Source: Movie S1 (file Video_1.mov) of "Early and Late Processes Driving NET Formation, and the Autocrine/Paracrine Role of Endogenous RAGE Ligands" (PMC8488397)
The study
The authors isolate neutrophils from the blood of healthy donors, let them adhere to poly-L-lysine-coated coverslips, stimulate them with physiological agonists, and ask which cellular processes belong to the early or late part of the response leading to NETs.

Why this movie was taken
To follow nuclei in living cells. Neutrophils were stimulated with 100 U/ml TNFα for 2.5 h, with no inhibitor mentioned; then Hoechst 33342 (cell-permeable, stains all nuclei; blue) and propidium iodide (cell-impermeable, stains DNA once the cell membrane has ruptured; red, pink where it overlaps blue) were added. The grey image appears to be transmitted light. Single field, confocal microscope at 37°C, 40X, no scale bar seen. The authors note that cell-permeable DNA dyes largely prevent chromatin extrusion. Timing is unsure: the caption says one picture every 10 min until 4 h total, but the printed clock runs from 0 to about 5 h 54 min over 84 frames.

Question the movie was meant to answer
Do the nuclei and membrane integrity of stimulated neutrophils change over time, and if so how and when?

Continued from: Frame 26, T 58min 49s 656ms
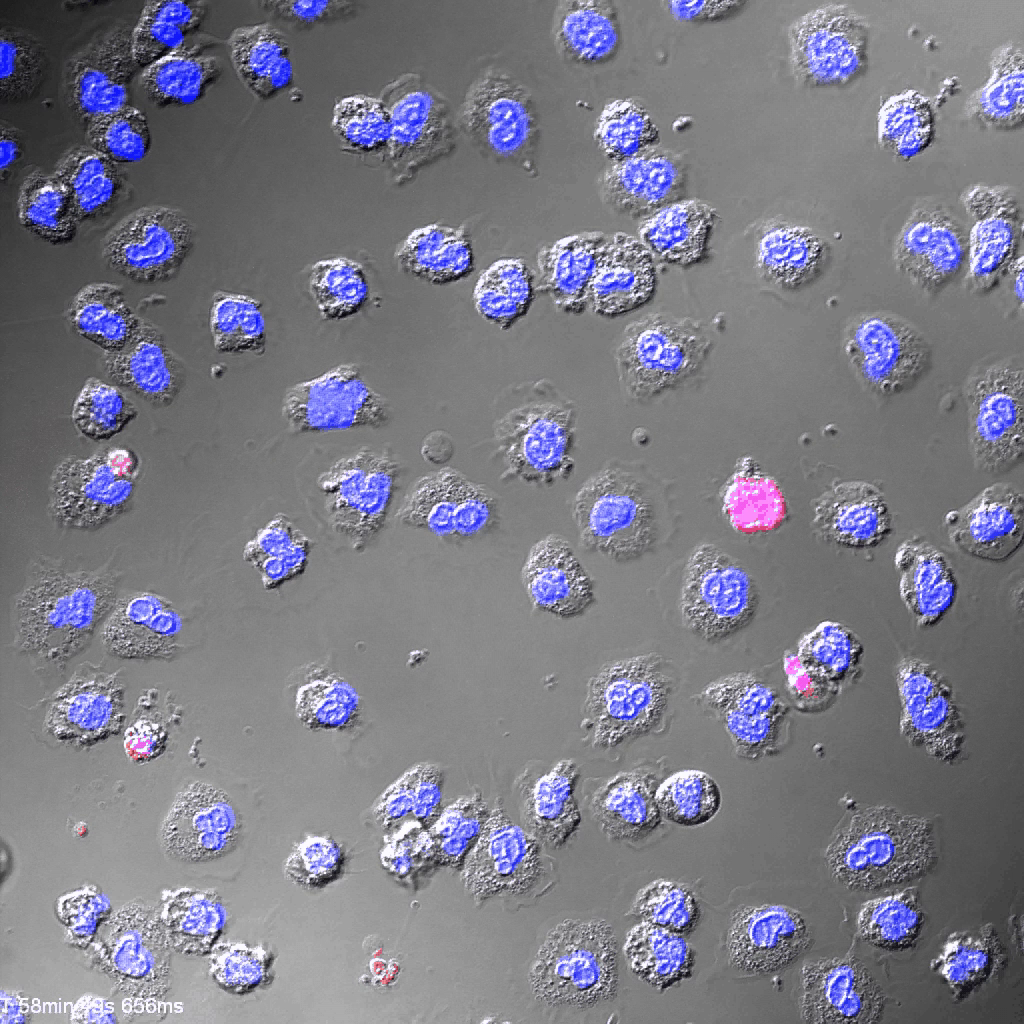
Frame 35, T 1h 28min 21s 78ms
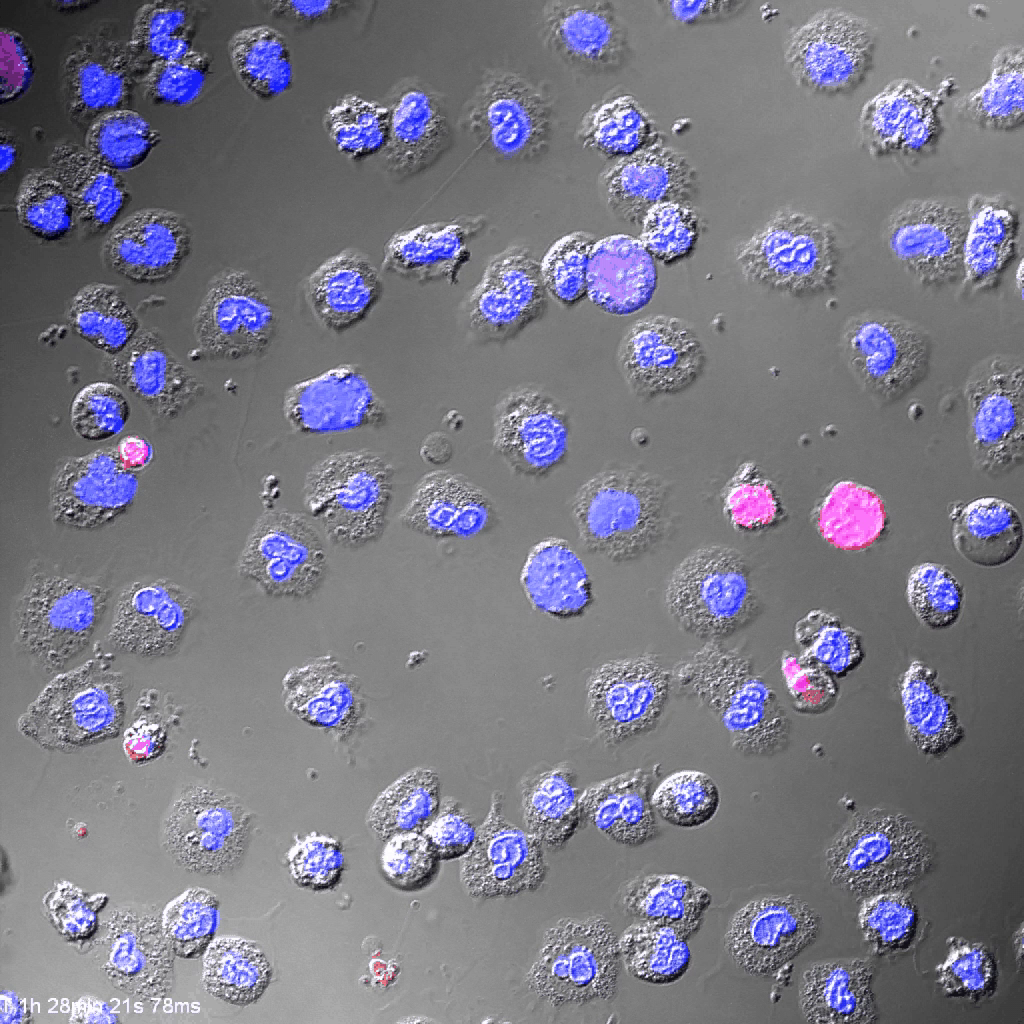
More neutrophils now take apart their nuclei, and in the two whose rupture can be followed, chromatin fills the cell before the membrane fails. Right of centre, next to the first ruptured cell, a neutrophil rounds smoothly with its nucleus still compact, keeps that form for over ten minutes, then spreads its chromatin across the cell between about 1 h 13 and 1 h 21 min. It still excludes propidium iodide then, but is strongly stained by 1 h 28. A cell in the upper central cluster has chromatin throughout by 1 h 13, yet admits only a little dye by the end, suggesting a partial leak. At the upper-left edge, a cell with swollen chromatin also begins to stain.

Swelling does not require prior rounding or prompt rupture. Below the centre, a spread, granular cell's nucleus enlarges steadily to about 2.5 times its area and nearly fills it without dye, and the flat, angular-nucleus cell stays sealed after some 30 minutes. Envelope breakdown and chromatin swelling, probably aided by granule proteases, thus seem separable from plasma membrane failure.

The first ruptured cell's DNA shrinks rather than spreading, so no NET is extruded. The cell that blebbed earlier remains round with a compact, unstained nucleus, and most neighbours keep lobes.

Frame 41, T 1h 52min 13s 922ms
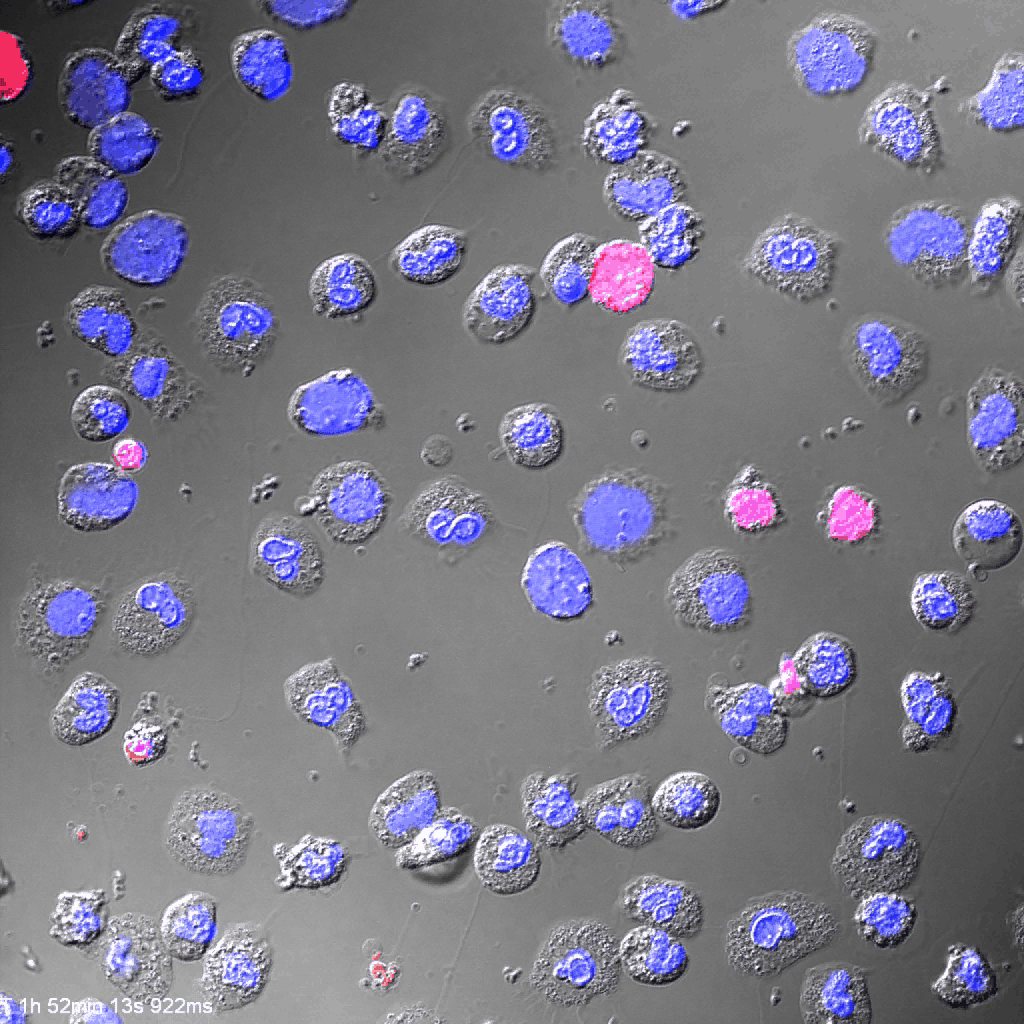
More neutrophils are now decondensing their chromatin, but few lose their membrane barrier, so sealed cells with swollen nuclei are accumulating. At upper left, a notched nucleus loses its lobes and fills most of its cell within about 12 minutes without admitting propidium iodide. Near the centre, another nucleus more than doubles its area over about 30 minutes while its cell stays flat, with granular cytoplasm around the rim, another case of swelling without rounding. That smooth border suggests chromatin is still confined, though the envelope itself is not resolved.

The upper central cell's partial leak widens into strong propidium iodide staining between about 1 h 36 and 1 h 44, roughly half an hour after chromatin filled it. The angular-nucleus cell remains sealed after nearly an hour, so rupture probably needs a separate trigger or slow membrane weakening.

The more recently ruptured cell's DNA contracts to about half its area rather than spreading, perhaps because Hoechst limits extrusion. Many neighbours keep lobes, and the blebbed cell stays compact.

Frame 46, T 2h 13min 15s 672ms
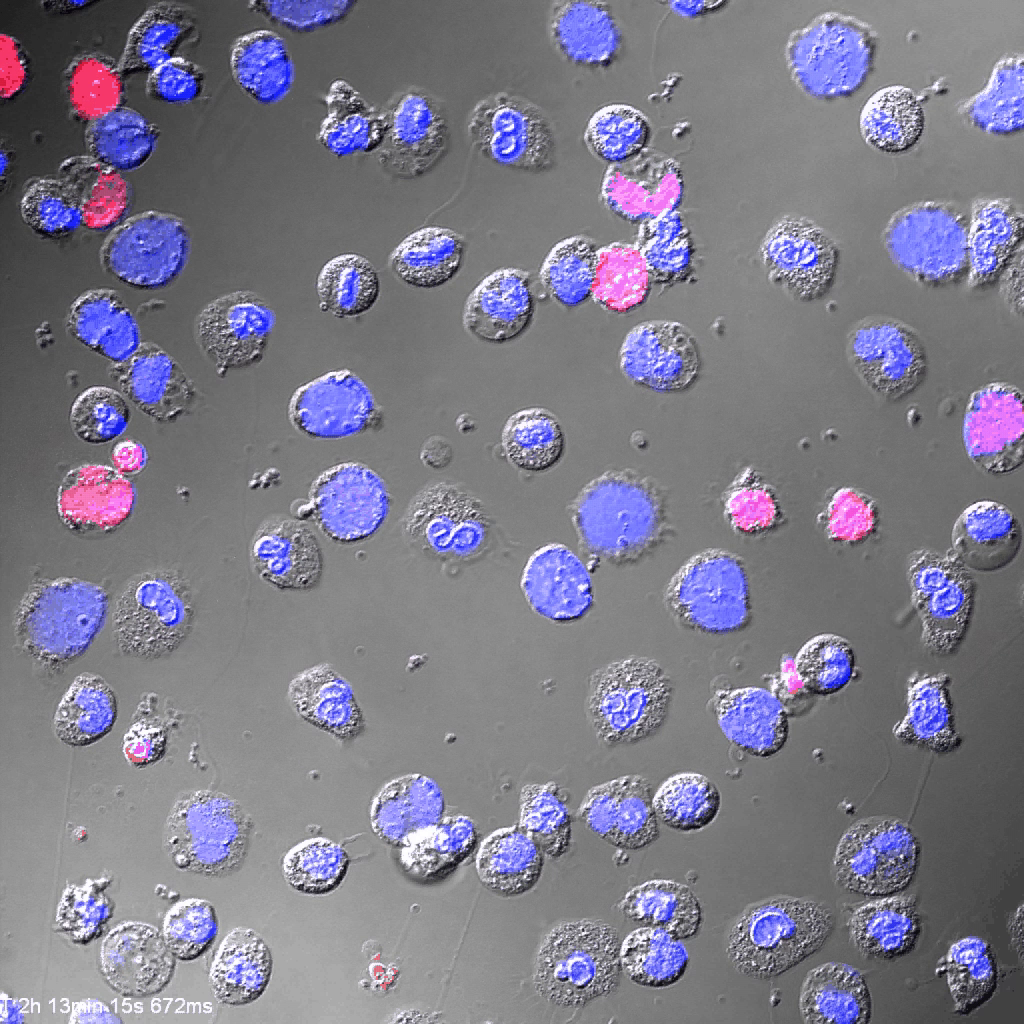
The neutrophils are now losing membrane integrity more often: five previously sealed cells admit propidium iodide within about 20 minutes. One at upper left, its chromatin already nearly filling it, stains fully within four minutes, then its DNA contracts. The others fill gradually, suggesting a slowly widening leak. In the cell touching the round stained body, dye enters the main chromatin mass first, then a paler lobe already lying in the cytoplasmic rim, and finally the gap between them. The stained area grows only slightly, but some chromatin is probably still spreading after the barrier fails.

Several of these cells kept a visible granular cytoplasm when dye entered, so chromatin need not fill the cell before rupture. Conversely, the angular-nucleus cell stays sealed, and more cells join it: at left, left of centre and right of centre, nuclei expand over roughly 10–40 minutes without admitting dye. Nuclear swelling and membrane failure are thus linked but separately timed. Ruptured cells still have sealed neighbours, many nuclei remain lobed, and no DNA spreads beyond the cells.

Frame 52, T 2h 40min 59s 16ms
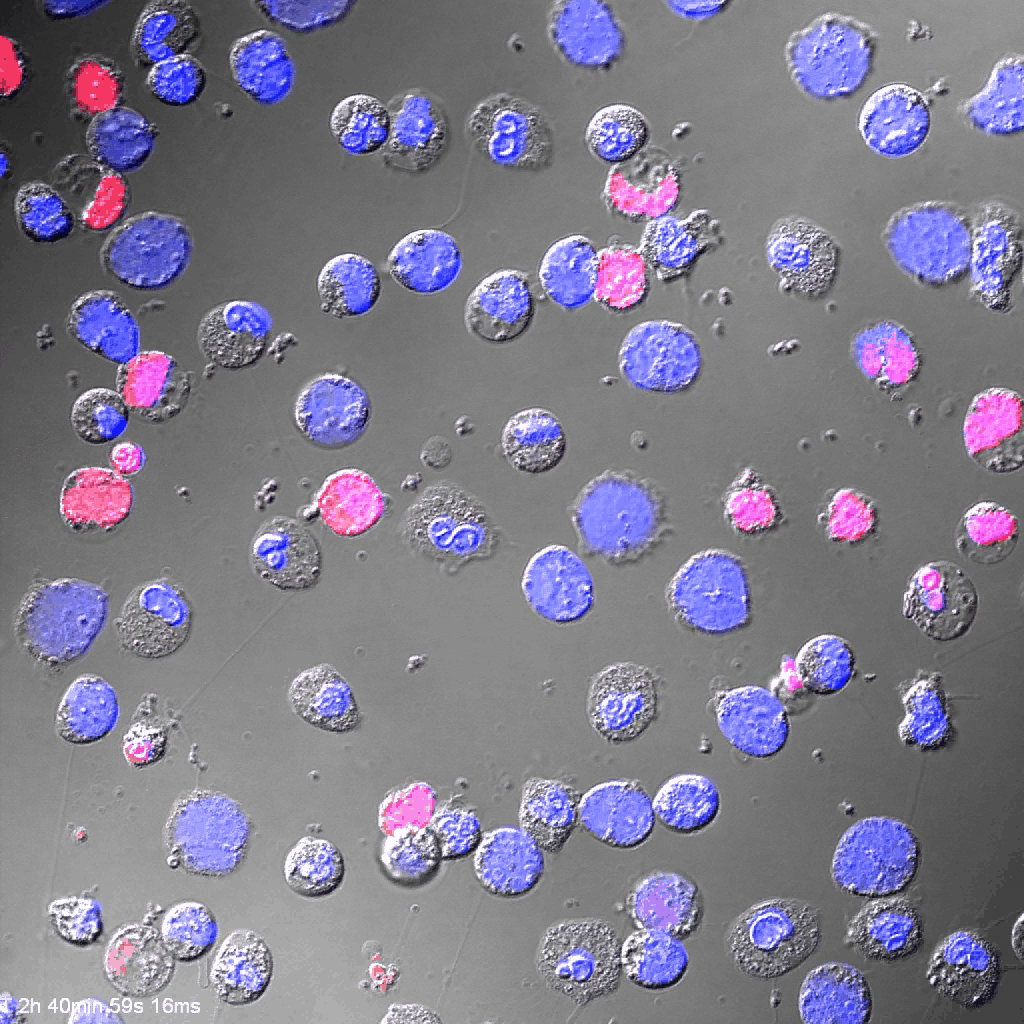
The neutrophils now enter nuclear decondensation in greater numbers, and rupture follows at widely different delays. In the lower-right cell, separate lobes swell, meet and fill the cell within about 18 minutes, with granular cytoplasm squeezed into a shrinking wedge. Others in the lower row and above centre follow, still excluding propidium iodide. One lower cell goes further: chromatin fills it by 2 h 27 and faint dye enters by 2 h 41. The angular-nucleus cell, swollen for well over an hour, now draws its flat outline into a smooth sphere, yet stays sealed.

At far right, two neighbours lose their barrier without decondensing. One, which has long carried a large clear, granule-free bleb, stains at 2 h 22 around a compact nucleus. The other rounds up, its cytoplasm clears, and dye enters from 2 h 32 while its two lobes stay small and separate. This suggests a second, non-NET route, such as necrosis, so propidium iodide alone does not identify NET-type death. At lower left, a spread cell's nucleus has faded away and leaves only a faint stained patch; its DNA may be degraded or too dilute to see.

Other cells rupture within about ten minutes of first leaking, including one left of centre already filled with chromatin. No NET spreads.

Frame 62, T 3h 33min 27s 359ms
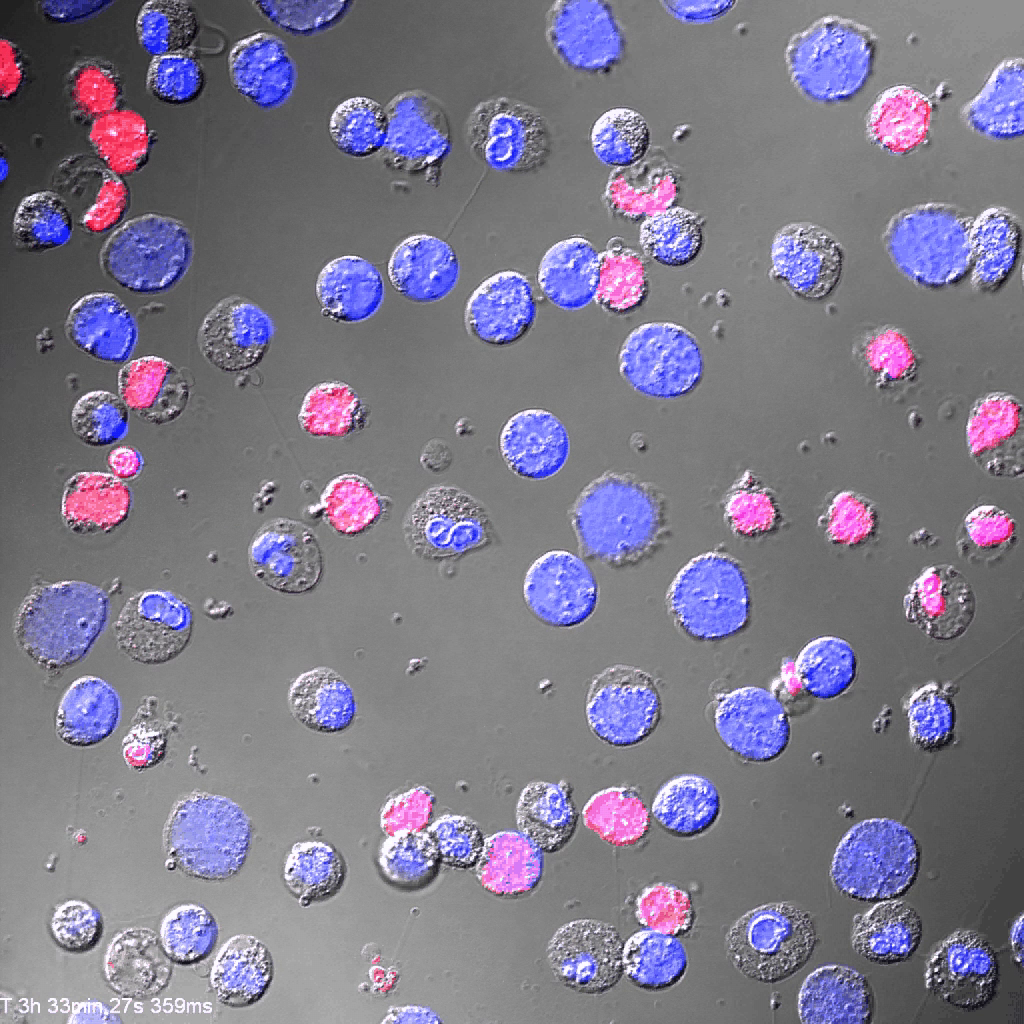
The neutrophils have almost stopped crawling, and their main remaining changes are nuclear swelling and, later, membrane rupture. Near the centre, a band-like nucleus beside granular cytoplasm begins to widen at about 2 h 46, fills most of its cell by about 3 h 06 and has tripled its area by about 3 h 15. A neighbour above and to its left starts later, near 3 h 10, and is largely filled by 3 h 33. Chromatin decondensation therefore begins asynchronously and takes tens of minutes once under way, and both cells still exclude propidium iodide.

At least five sealed cells, all already filled with chromatin, now rupture at different times. The angular-nucleus cell left of centre stains by 2 h 46, within about five minutes of rounding up but nearly two hours after its nucleus began to swell; others follow through 3 h 33. Rounding may thus mark failing cortical tension or rising pressure just before its rupture. Its DNA then contracts by about a third and its margin roughens, probably as contents leak away, and no NET spreads.

Several broad, flat cells with swollen nuclei stay sealed throughout, so swelling alone does not set rupture time. The leaky far-right cell's two lobes have merged but remain compact, still unlike full decondensation. A minority of cells keep clear lobes.

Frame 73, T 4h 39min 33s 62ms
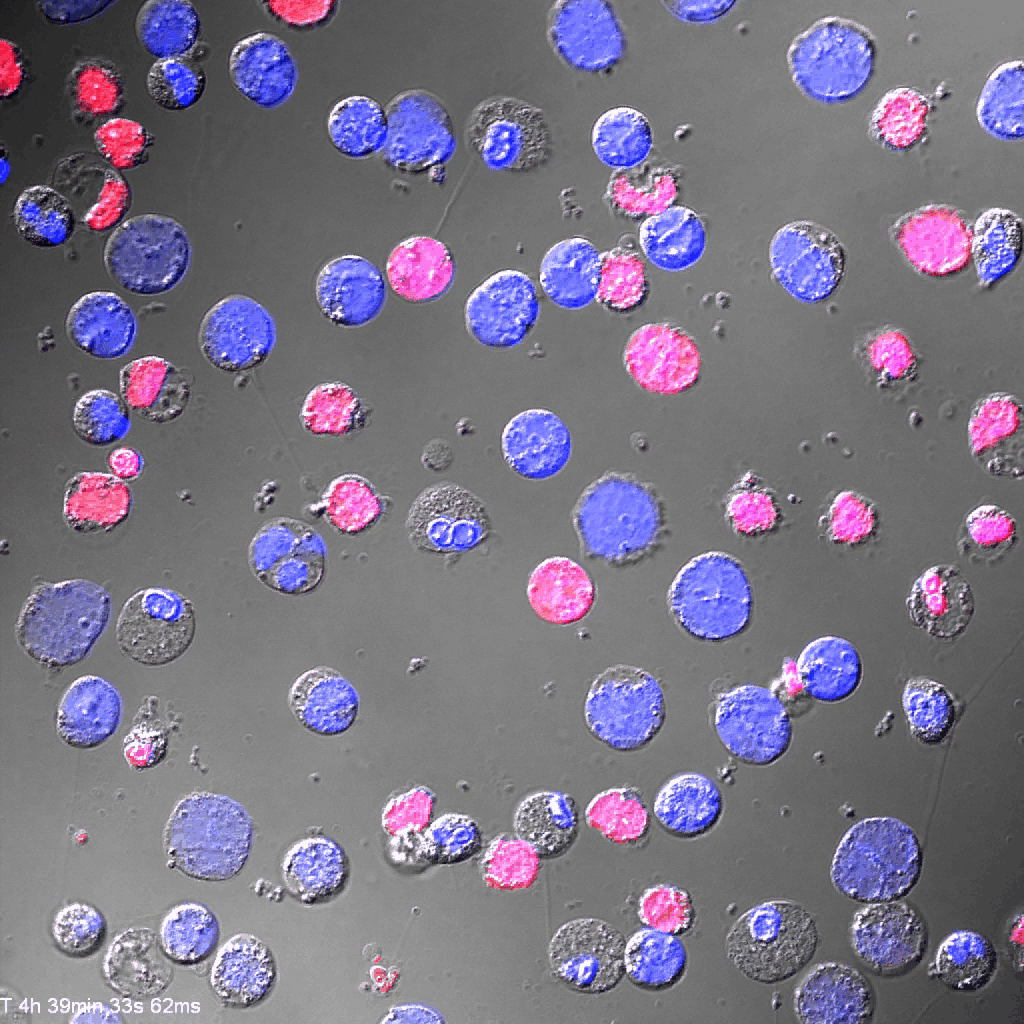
The neutrophils' remaining activity is the late half of the lytic programme: chromatin loosens in more cells, and sealed, chromatin-filled cells keep failing one at a time. At least five previously sealed cells admit propidium iodide. A large one right of centre stains at 4 h 03 and fully by 4 h 09, and one below it begins at 4 h 15 and is full by 4 h 21, so a small leak probably widens over minutes. Their DNA then contracts slightly, and no NET spreads.

Nuclear swelling continues without rupture. At left, a nucleus confined to one side of its cell enlarges gradually from about 3 h 40 and nearly fills it by 4 h 40, a slower course than that of the band-like nucleus earlier.

In the lower cluster, a smooth rounded cell abruptly becomes a granular remnant near 4 h 03 without clear propidium iodide staining; it may have detached or lysed by another route. A few broad granular cells go the opposite way: their nuclei stay sharply outlined and shrink. In one at lower right, the C-shaped nucleus closes into a compact body about 40% smaller. These cells may be heading for apoptosis instead, though no apoptotic marker is shown.

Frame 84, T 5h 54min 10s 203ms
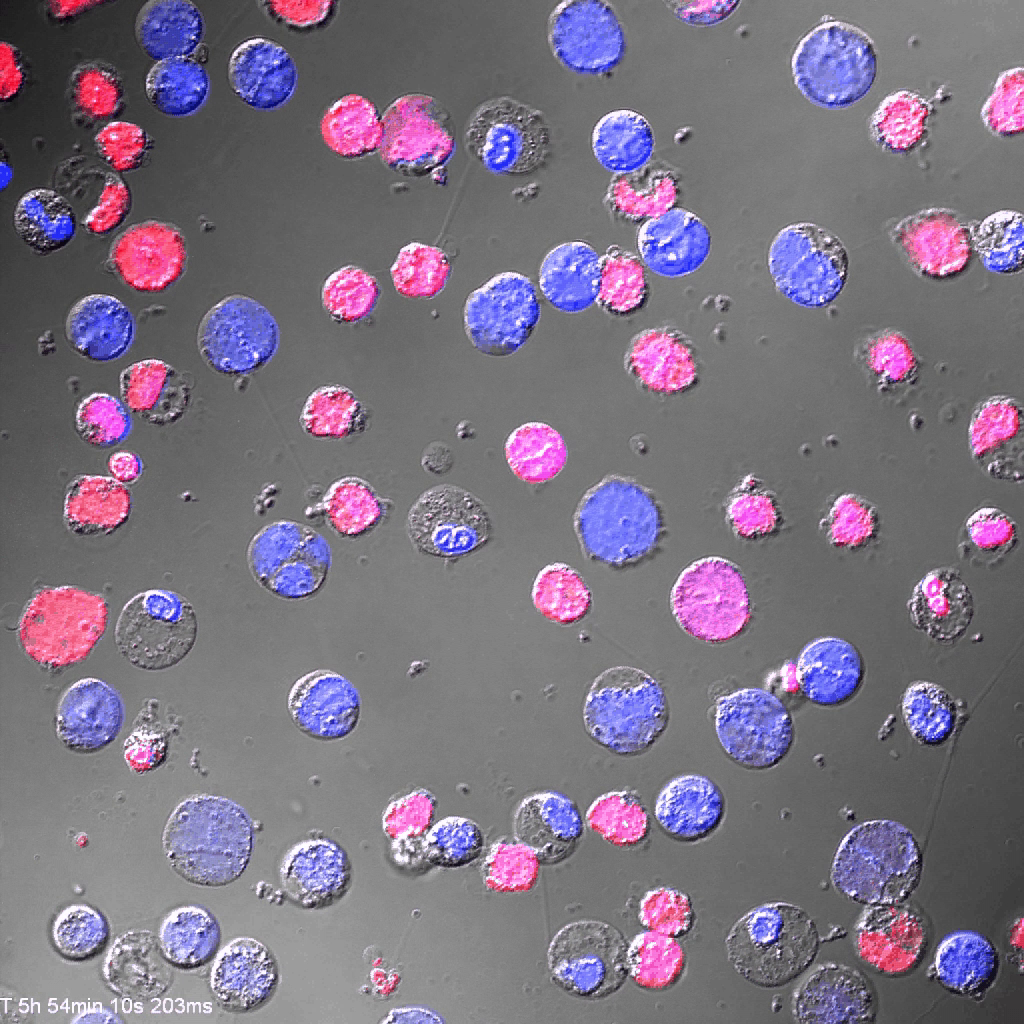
The late lytic phase now dominates: at least ten previously sealed neutrophils admit propidium iodide in 75 minutes, mostly cells whose chromatin had already swollen. Rupture is still staggered. The large upper-left cell stains faintly at 4 h 52 and strongly by 4 h 59, more than three hours after its nucleus swelled. A broad cell at the left edge begins near 5 h 19 and is strongly stained by 5 h 26–5 h 33, and several others turn positive only in the last 14 minutes. Each membrane probably weakens independently, with a small leak that widens. Many ruptured cells still touch sealed neighbours.

After rupture the DNA usually draws in and its margin roughens, as in the paired cells left of upper centre, whereas the broad left-edge cell's DNA keeps its area. In neither case does a NET spread; Hoechst may be restraining it.

Earlier steps also continue: compact nuclei in an upper-left and a lower-right cell expand to nearly fill their cells without admitting dye. A few broad granular cells still keep compact nuclei. In most cells that ruptured, nuclear swelling preceded membrane failure, often by a long and variable delay.

